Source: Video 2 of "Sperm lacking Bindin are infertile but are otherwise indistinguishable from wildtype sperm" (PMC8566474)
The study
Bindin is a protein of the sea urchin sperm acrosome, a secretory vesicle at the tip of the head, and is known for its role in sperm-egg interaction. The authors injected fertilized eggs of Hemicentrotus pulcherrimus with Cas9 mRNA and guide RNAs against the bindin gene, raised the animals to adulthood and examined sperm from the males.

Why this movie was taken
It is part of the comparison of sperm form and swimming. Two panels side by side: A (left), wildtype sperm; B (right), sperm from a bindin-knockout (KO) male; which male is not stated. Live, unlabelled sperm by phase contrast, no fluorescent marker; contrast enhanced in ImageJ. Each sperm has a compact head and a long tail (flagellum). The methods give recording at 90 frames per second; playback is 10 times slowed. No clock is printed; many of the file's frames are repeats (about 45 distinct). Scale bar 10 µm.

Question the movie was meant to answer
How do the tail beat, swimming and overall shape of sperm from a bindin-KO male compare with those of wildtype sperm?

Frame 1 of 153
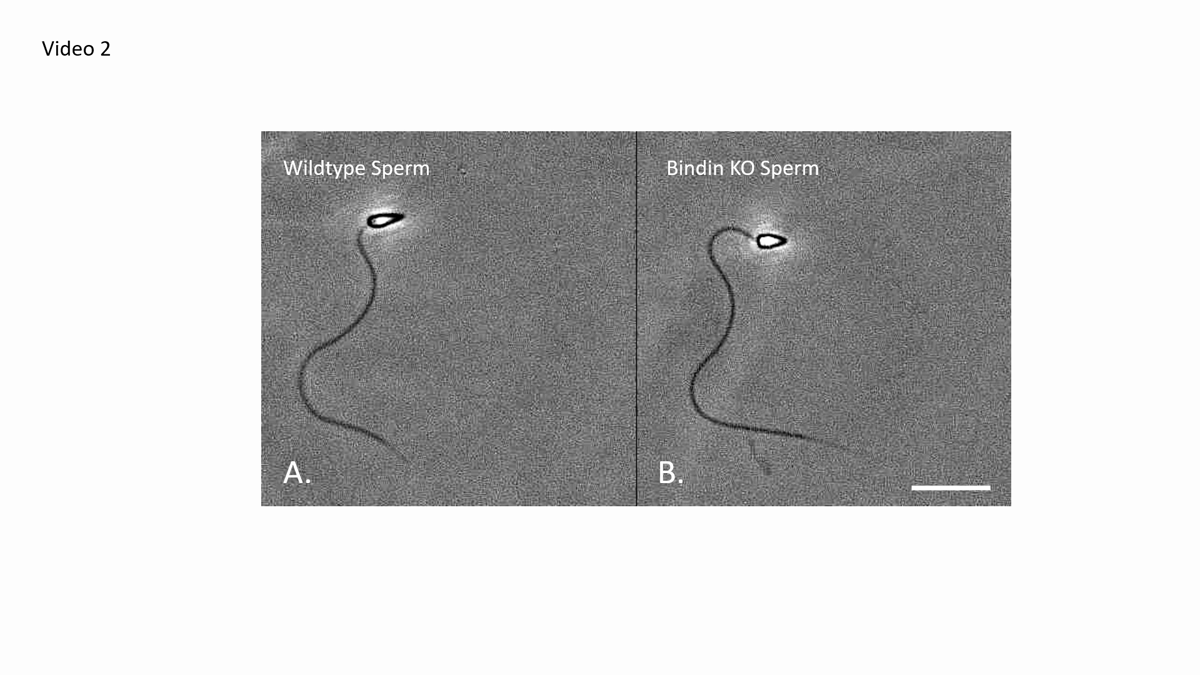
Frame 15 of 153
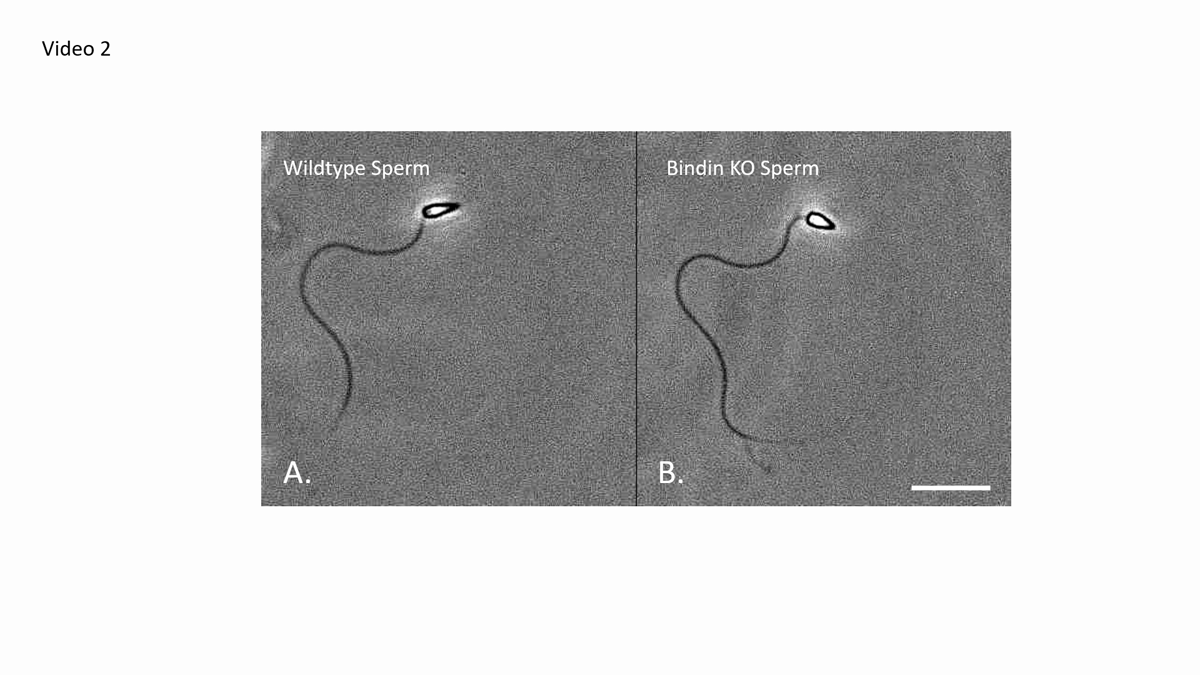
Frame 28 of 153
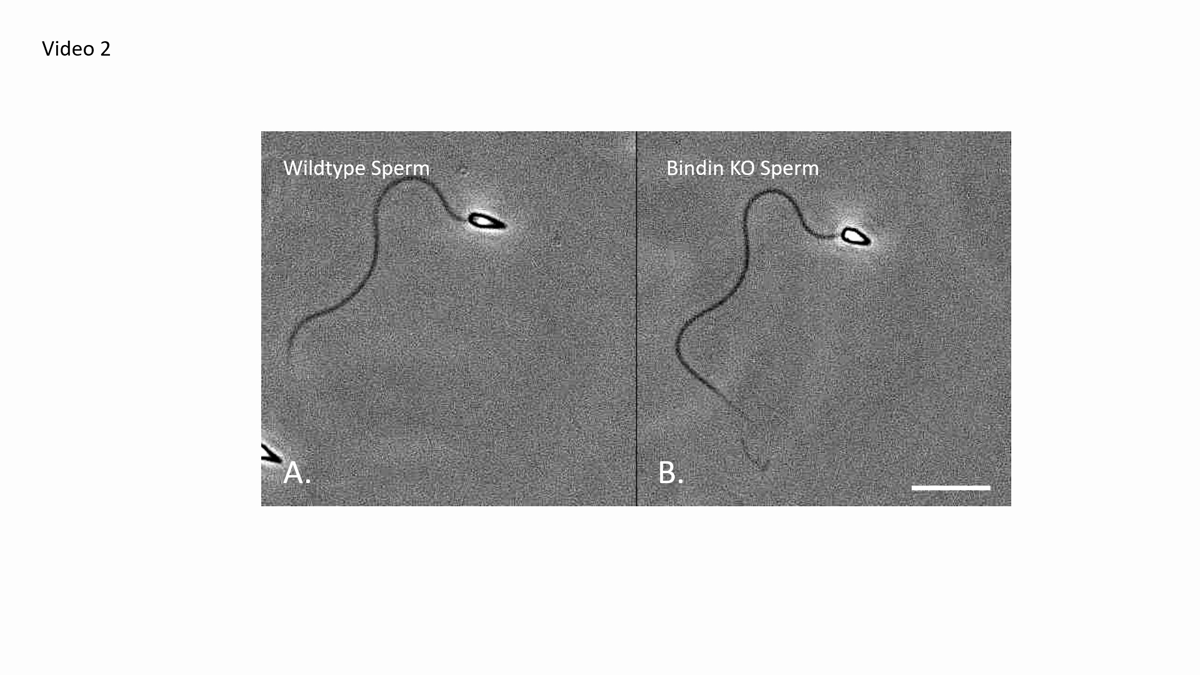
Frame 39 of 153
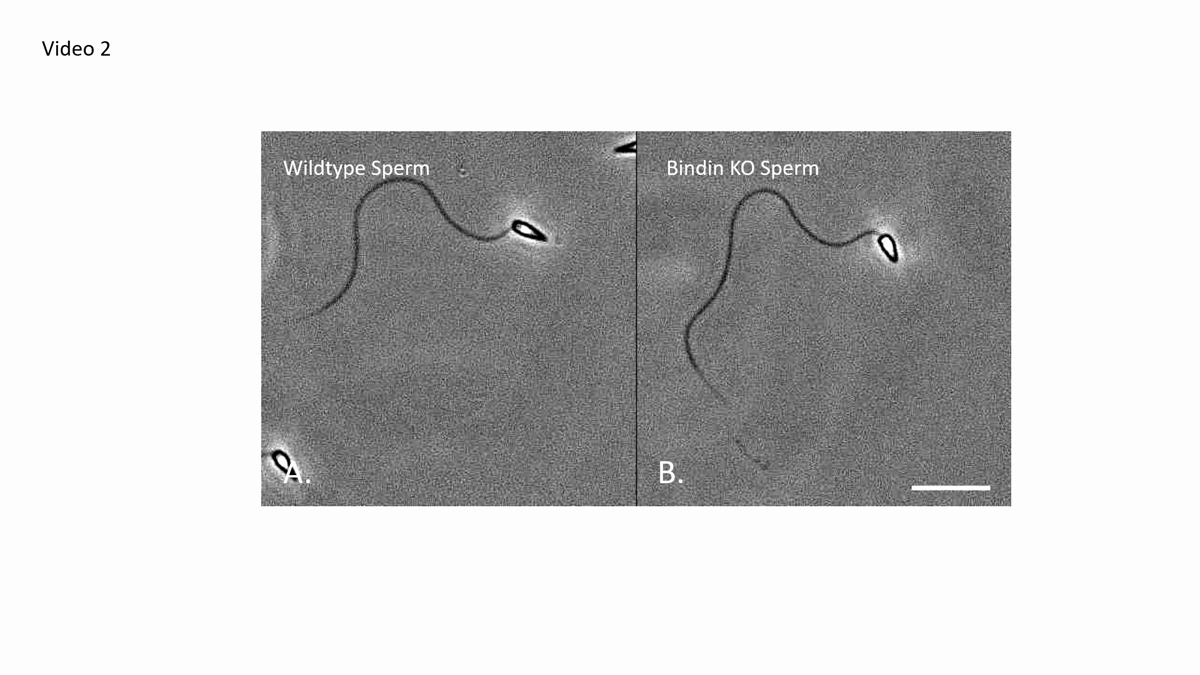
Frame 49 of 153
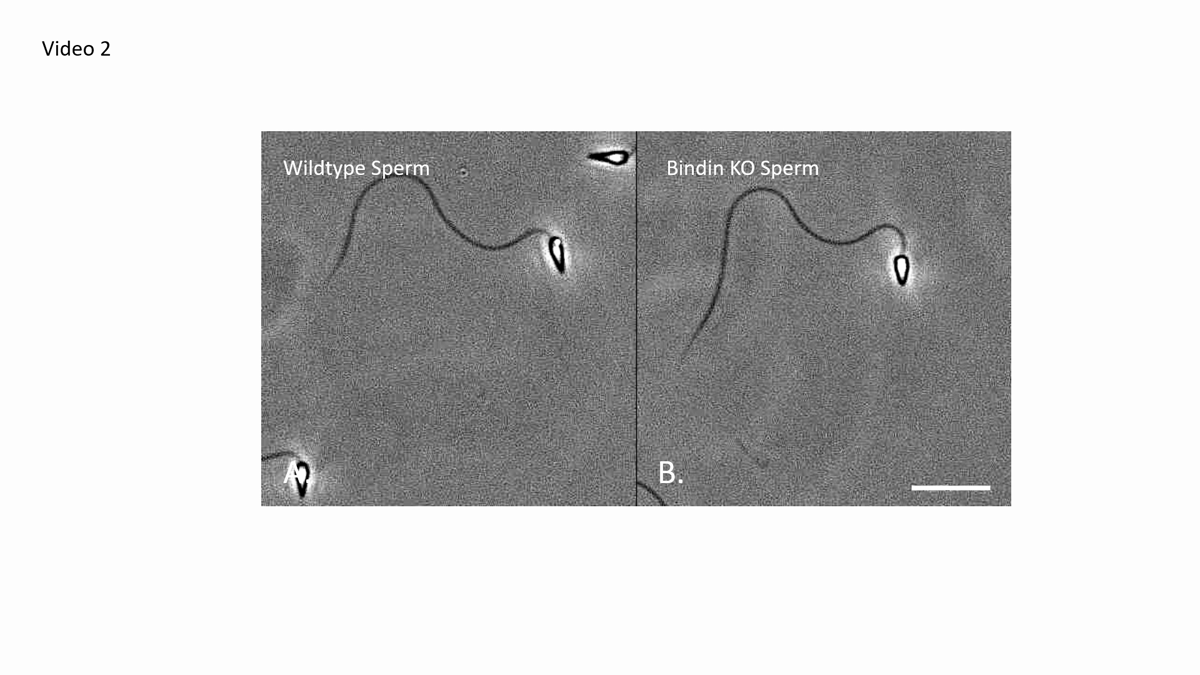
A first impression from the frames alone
The KO head is short, wide and blunt and lacks the long narrow front seen on three wildtype heads. Seen: through about three-quarters of a circle the KO head stays shorter (about 3.8 against 4.7 µm, from the notes) and wider, with an open bright centre. The tracked wildtype head and both wildtype neighbours taper to a long narrow point. Persistence through many headings makes a momentary yaw unlikely as the cause, but a constant tilt or different height is not excluded. Known: Bindin is stored in the acrosome at the head tip. Inference: without its main cargo the vesicle could be smaller or differently shaped, shortening the front of the head. Equally, this male may make shorter, wider heads, or this cell may be one variant. The acrosome is not resolved, and only one KO head is ever whole in view.

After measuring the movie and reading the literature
Bindin-lacking sperm have a shorter, blunter head
One filmed sea urchin sperm lacking Bindin has a head about one fifth shorter than the filmed normal sperm, and the source paper already measured a head shortening of about one tenth across three mutant males.

A sea urchin sperm carries Bindin in the acrosome, a vesicle at the tip of its head. The first reader saw that the filmed knockout head was short, wide and blunt, and suggested that an acrosome without its main cargo might shorten the head.

What the movie cannot show comes first. It offers one well measured knockout head, the acrosome is not resolved, and a constant tilt of about 37° cannot be excluded. The 45 distinct images repeat the same cells.

The length difference is nevertheless real in these cells. The tracked wildtype head is 4.94±0.06 µm long and the tracked knockout head 3.93±0.06 µm, in 45 of 45 images each, without overlap, with no trend over time and almost none with heading. Three thresholds agree. The one wildtype neighbour seen whole is 5.05-5.29 µm. A second knockout head is also short and blunt, but in one image at the panel edge. The missing micrometre lies at the front. Width is weaker evidence: 1.99 against 1.81 µm for the tracked pair, while the wildtype neighbour reaches 1.83-1.98 µm. Visible tail length also differs, by a crude trace, so the two cells may lie differently in focus.

The source paper answers the question. Its abstract names a slightly shorter head and attributes it to an acrosome lacking Bindin. Figure 3 reports 4.83 against 4.32 µm (p<0.005; 73 and 40 sperm; 5 and 3 batches) and no width difference. SEM gives 8%. TEM shows a thinly filled, vacuolated acrosome in three of three knockout sections from one male. The authors averaged two orientations per sperm, so tilt is a poor explanation of the group result.

The filmed pair, whose first image is Figure 4A, differs by 20%, twice the published mean. Cell or male variation, or tilt, probably adds to the genotype effect; that is inference. That poor filling of the acrosome causes the shortening is also inference, in the paper as here.

A weak lead remains. The fossa at the front of the nucleus looks shallower in knockout sections or unseen after egg jelly, but sections are few, their planes unknown, and wildtype fossae vary. Blind measurement of serial sections would decide.

Movie S1 does not resolve heads. Verdict: real for length, unproven for width, already published in the source paper.

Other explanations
1. Constant tilt of the KO cell: needs about 37° (arccos 3.93/4.94, inference) held over about 270° of circling. Length hardly changes (SD 0.06 µm), but a constant tilt would also be steady, so this is not excluded by the movie. Visible tail differs too (median 41.6 µm wildtype, 48.0 µm KO, with outliers to over 100 µm from faulty tracing), which may mean the two cells lie differently in the focal plane. The published group result averaged two orientations per sperm. About 0.1 as main cause, 0.35 as contributor. 2. Different magnification: one scale factor cannot make the head shorter and wider, and the visible KO tail is not shorter; rejected. 3. Focus or contrast: same result at three thresholds; it could alter the bright interior and width. About 0.1 for length. 4. Differences among males or cells regardless of genotype: could explain the excess over 10.6% and the width; about 0.15 as main cause of this pair's difference, since only one male of each kind at most is shown. 5. Discharged acrosome in this cell: not excluded, about 0.05; TEM of KO sperm in sea water shows a vesicle in 3 of 3 sections.

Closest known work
PMC8566474 (source, opened): same phenotype and same explanation, in more cells and three KO males; it finds a smaller mean effect and no width change. Nothing in the main claim is left as new. PMC8403831 (opened, passages): first report of the knockout; sperm appeared normal, no Bindin label at the tip; no head measurement in the passages read. PMC10476415 (opened, passages): loss of ACTL7A gives small-headed human and mouse sperm through a defective acrosome-acroplaxome-manchette complex; same link of acrosome defect and head size, but a cytoskeletal protein in mammals.

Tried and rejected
Rejected as causes of the length difference: threshold choice, clipped heads, heading or image axis, change over time, magnification. Narrowed: the KO head as specifically wider, because the wildtype neighbour reaches 1.83-1.98 µm. Dropped: circle radii 15.3 v 12.6 µm, one cell each. Tail length by skeleton is crude and unreliable at the fading end; the paper finds no difference. First neighbour crops cut off the top of the panels and were redone.

